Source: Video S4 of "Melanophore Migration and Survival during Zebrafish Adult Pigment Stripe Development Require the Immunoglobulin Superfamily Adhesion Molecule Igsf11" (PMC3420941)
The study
The authors analyse seurat, a recessive zebrafish mutant with an abnormal adult pigment pattern, and examine the behaviour of its melanophores (black pigment cells) and their precursors in fish, in explants and in culture.

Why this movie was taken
It is the mutant half of a pair; the other movie shows wild-type melanophores. Pigment cells were isolated from adult fin tissue by enzyme digestion and density centrifugation, plated on type IV collagen, kept overnight at 28°C, then given fresh L15 medium with 5% serum and imaged. This is a single panel; no fluorescent marker is described, and melanophores are dark from their own melanin. A red outline marks one cell, presumably the example tracked; the number inside reads 1 in the first frame and 25 in the last, apparently a frame count. Cell positions were plotted hourly from 12 to 36 h after the medium change, but the companion caption gives a 48 h movie, so the frame interval is uncertain. No scale bar or clock is visible.

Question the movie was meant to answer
How do isolated seurat mutant melanophores attach, change shape and move in culture?

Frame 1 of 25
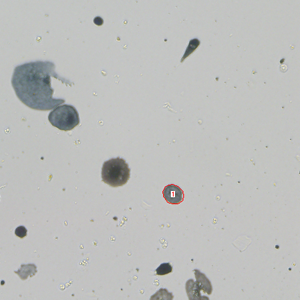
These are melanophores from adult seurat zebrafish fins, neural crest-derived cells packed with melanin-bearing melanosomes, now separated from the neighbours and skin matrix that normally guide them. In the fish, melanophores and their precursors attach, spread, migrate and sort into stripes. From other work, seurat is known to disrupt Igsf11, an immunoglobulin-superfamily cell adhesion protein. Plating sparse cells on collagen IV asks how well mutant cells attach, spread and move when left largely to themselves: integrins would normally grip the collagen while actin pushes the margin outward and myosin pulls the rear in.

The cells have reached very different states of spreading. One has flattened into a broad crescent whose melanin is spread thin enough to look grey; its convex margin is probably a lamella, and the ragged strand on its concave side probably a retraction remnant, though one frame cannot show direction. The smaller cell beside it, nearly or actually touching, and the outlined cell are rounder and only moderately spread. Several small, nearly black bodies are compact, poorly spread cells or pigmented fragments, and a teardrop-shaped one tapers to a single tail. The brown, rough-edged disc has a dense centre, consistent with thick cytoplasm or centrally gathered melanosomes. Viability and motility remain untested.

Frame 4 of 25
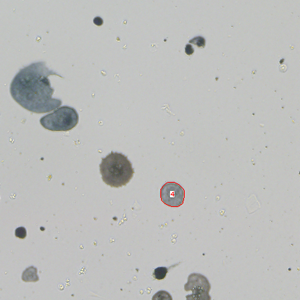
The mutant melanophores are alive and remodelling, but mostly spreading or changing shape in place rather than travelling. The outlined cell widens by roughly a fifth, chiefly early on, while its centre barely shifts. The brown disc spreads on all sides behind a spiky margin, and its dense centre lightens by the last frame as the cell flattens or its melanosomes disperse. Such radial growth suggests actin-driven protrusion with working collagen adhesions, probably integrin-based, but no settled front and rear.

The crescent's neighbour does polarise, pushing a broad lobe along the crescent's edge while its dense region stays behind. The crescent draws in its ragged strand to a thin taper, supporting the retraction-remnant reading, yet its body scarcely advances.

Other cells hold on poorly. A small, flat, ragged cell collapses to less than half its area and darkens, then re-spreads within one frame, so its grip can be lost and quickly regained. The teardrop shortens, becomes beaded and ends as two dark bodies, probably by fragmenting, although two overlapping cells separating is possible. A compact dark cell now carries a thin tail, either a new process or a retraction fibre.

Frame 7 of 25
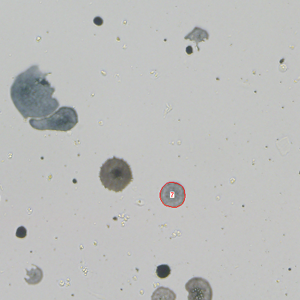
The mutant melanophores keep remodelling vigorously, but little of that turns into travel. The crescent's neighbour extends its lobe into a narrow process while its broad, dense end stays put, so protrusion outruns rear retraction. The crescent loses most of its taper and pushes an angular corner along the same border; the two cells do not visibly overlap, possibly because contact restrains protrusion.

The brown disc shifts by roughly an eighth of its width, after its margin roughens on the side it moves toward. Its centre darkens again, so the earlier lightening was reversible, through thickness or melanosome redistribution. The outlined cell remains round and nearly stationary.

The fragmenting-teardrop reading now looks less likely: both bodies flatten at different times, one then recompacting, which suggests two small living cells. The small cell that earlier collapsed and re-spread becomes a ragged-backed crescent, probably breaking symmetry, while the tailed cell withdraws its tail and rounds up.

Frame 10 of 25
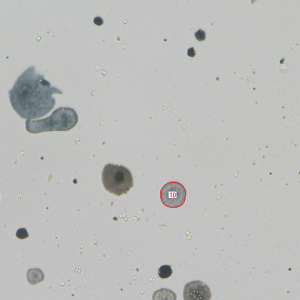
The mutant melanophores still hold the collagen and protrude, but they keep losing polarity or pulling back before the body moves. The small cell that became a ragged-backed crescent rounds up almost in place within one frame and stays round, so its symmetry breaking was transient rather than a start to migration. Of the two small cells beyond the crescent, the flattened one collapses to a dark body, partly re-spreads, then recompacts. Such cycles confirm a living cell and suggest contraction repeatedly overcoming weak adhesions.

The crescent's neighbour advances its process slightly while its rounded rear stays anchored, stretching it into a dumbbell. The crescent retracts its corner along their border, opening a gap, and grows a pointed process from its concave side, beyond its former edge.

The brown disc drifts slightly and loses its spikes along one smooth, blunt side; its dark centre becomes compact and off-centre, probably through melanosome gathering or local thickening. The outlined cell remains round and stationary.

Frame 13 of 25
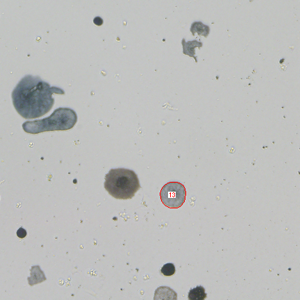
The mutant melanophores repeatedly grip and release the collagen, so effort that could drive migration goes into spreading and collapsing almost in place. One compact dark cell flattens over two frames into a disc with a paler interior, then balls up by the third. A small flat cell near it shrinks to a dark body and re-spreads into an angular sheet, while a larger one cut by the edge of the view collapses and stays compact. Contractility probably overcomes short-lived adhesions, though melanosome aggregation inside an unseen clear margin could exaggerate the collapse.

The two small cells beyond the crescent stay compact, then both spread abruptly into ragged, notched sheets, one with a tail, confirming that neither had died.

The crescent pulls in its upper horn and rounds and darkens as its area shrinks. Its neighbour's process gains a little more ground, but its rear does not follow, so the cell stretches rather than translocates. The brown disc drifts about a fifth of its width while spreading, spikes forming and then smoothing, as its dense centre becomes more diffuse. The outlined cell remains static.

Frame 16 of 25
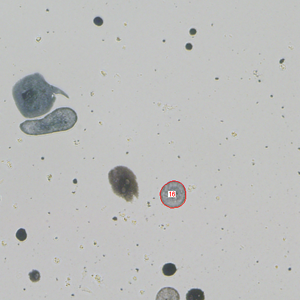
The mutant melanophores can polarise, but the asymmetry still does not become travel. The brown disc gives the clearest case: it spreads into a pale, spiky sheet, then narrows and darkens into an oval with one smooth, rounded end and one ragged, notched end. That resembles a front and a retracting rear, yet its centre barely moves, so contraction of one flank is equally possible. Pale spots in its centre are probably nuclei or vacuoles excluding melanin.

The two small cells beyond the crescent collapse one after the other and stay compact, while the angular sheet shrinks to a small dark body. Their staggered timing favours cell-by-cell loss of adhesion over a culture-wide signal.

The crescent's process sharpens and lengthens slightly as a dense internal structure shifts across the cell, perhaps through cytoskeletal rearrangement. Its neighbour extends its process tip and thickens its waist while the rear stays put, so protrusion remains uncoupled from rear release. The outlined cell remains round and stationary.

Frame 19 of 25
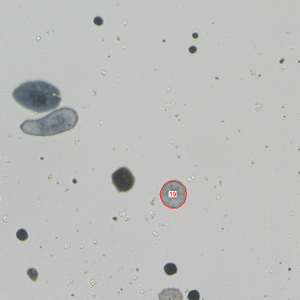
Contraction now outweighs protrusion in the largest mutant melanophores, shrinking their footprint without carrying them anywhere. The crescent pulls its pointed process back over three frames, leaving a notch, then narrows into a darker lens as its upper and lower margins draw in. Its dense structure shifts toward the notch, so internal contents are rearranging too. Actomyosin probably shortens the cell as adhesions release.

The brown disc briefly becomes smooth where it was ragged and pointed at the opposite end, then compacts around almost the same centre. This unstable polarity favours contraction over the front-and-rear reading. Its darkening and fading pale spots fit thickening or melanosome crowding.

One of the two small cells spreads into a notched sheet and collapses within a frame; the pair ends about half a cell diameter away, so spread-collapse cycles can produce slight displacement. The crescent's neighbour fills in its waist but stays anchored, and the outlined cell remains static, so contraction is not uniform across the culture.

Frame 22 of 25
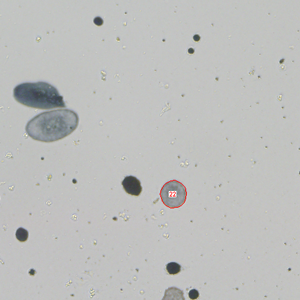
The brown cell now completes the movement cycle that mutant melanophores have mostly failed to finish. It elongates toward the outlined cell and flattens, its pale spots reappearing while its old trailing end stays put; that end then pulls in as the advanced end largely holds, and the cell compacts about half its width away. Adhesion at the front probably outlasted adhesion at the rear as myosin shortened the cell. This revises the earlier preference for contraction alone: the cell can polarise, though one step is not persistent migration.

A flat, pale cell cut by the edge of the view moves differently. Both its flanks have crept the same way since about frame 13, by roughly a third of its visible width, while it stays spread, so slow gliding without collapse is also possible.

The crescent's neighbour instead loses polarity, drawing its process tip back slightly and expanding its waist and outer flank into a smooth oval. The crescent briefly draws its far end to a point, then rounds it and narrows further, while its notched side becomes a dark taper along its neighbour, suggesting redistributed tension.

The small angular cell again spreads into a disc, then collapses to a tiny dark body. The outlined cell stays stationary.

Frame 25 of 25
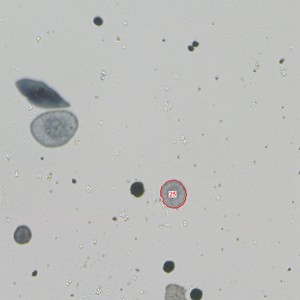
The brown cell takes a second, smaller step toward the outlined cell, then rounds up. Its advanced end gains a little ground and holds while its rear draws in; within the last frame it collapses from an oval into a dark ball. The rear probably released first, but contraction then erased the front-rear asymmetry, so movement remains episodic.

The crescent redistributes its contraction along one axis, becoming angular and then a narrow spindle as one tip extends along its neighbour. That neighbour pulls in its far end and bulges on its free side, losing its remaining elongation.

One of the two small cells spreads into a ragged sheet toward its partner, then collapses almost touching it, so a spread-collapse cycle again produces net displacement. Another compact cell flattens into a paler disc and stays spread. The small angular cell, by contrast, remains a tiny dark body, its longest spell without re-spreading; it may be losing its grip or dying. The compact cell that once bore a tail turns spiky, lurches about half its diameter, then recoils past its starting point, which suggests weak anchorage or a tether giving way.

The outlined cell remains spread but stationary; its new notch lies beside debris and may be a tracing error. These mutants attach and remodel, but mostly travel little; attributing that to Igsf11 loss requires the wild-type comparison.

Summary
Isolated seurat melanophores need actin-driven spreading, adhesion to collagen IV (probably through integrins) and myosin contraction to work in sequence if they are to move. These cells perform the separate steps but rarely link them. Over frames 1–4 the outlined cell and the brown cell spread radially. The outlined cell then stays round and flat, widening very slowly, with its centre fixed to frame 25. From frames 4 to 19 the crescent's neighbour holds an elongated process while its rear stays anchored, then rounds out by frame 25. The crescent loses its horns and contracts into a dark spindle. Small cells repeatedly spread and collapse from about frame 3; one stays a tiny dark body from frame 22. The brown cell drifts, then makes two steps after frame 19, ending roughly one initial cell diameter from its start as a compact ball. A flat cell cut by the edge of the view glides slowly, by about half its visible width in all. The interval remains unknown: 25 frames would fit hourly images from 12 to 36 h, or images every 2 h over the 48 h given for the companion movie.

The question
The movie answers partly. Mutant melanophores can attach: the outlined cell spreads and holds throughout, as frames 7, 13, 19 and 25 show. Their shapes range from stable discs to elongated, ragged, spindle and collapsed forms; compare the crescent and its neighbour in frames 1, 13 and 25. Most travel little. The brown cell is the main exception, with its clearest steps in frames 20–25. Failure to maintain polarity and adhesion probably limits migration, but neither was measured directly.

In the companion wild-type movie the outlined cell stays elongated and crosses about a fifth of the view, against about a tenth for the brown mutant cell and almost nothing for the outlined mutant, assuming equal scale. That supports reduced motility, but the examples were chosen by the authors: several other wild-type cells move no further than the brown mutant cell, and many also darken and contract. Compaction alone is therefore not specific to the mutant. With few cells and no scale bar, speed cannot be given.

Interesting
First, small pigmented bodies spread and collapse repeatedly, including the pair that emerged from the teardrop (frames 3–7, 13 and 17–18). Weak adhesion under high contractility could explain this. In fish keratocytes, low adhesion does give small, round, slow cells with variable protrusion, but their area stays constant (PMC3086868), so weak adhesion alone may not produce such large swings. They may also be enucleate fragments, or cells whose melanosomes aggregate. The cycling is certain, the cause is not. A nuclear stain, membrane label and low-dose myosin inhibitor would separate these options.

Second, the crescent contracts and darkens while its neighbour broadens and pales, along a border they never visibly cross (frames 13–25). Contact could restrain protrusion or one cell could yield space to the other, though coincidence is possible with one pair. Tracking many pairs and removing one partner by laser would test it.

Third, the most mobile cell is browner than the central cells and advances toward the stationary outlined cell (frames 19–25). The two large cells at the edge of the view share its tint, and one glides while the other collapses in place; a brownish wild-type cell moves less than its outlined companion. Tint therefore probably does not predict motility, though pigment state or cell identity could still matter, and attraction by the neighbour remains possible but weakly supported. Lineage markers and tracking of isolated versus paired cells would help.

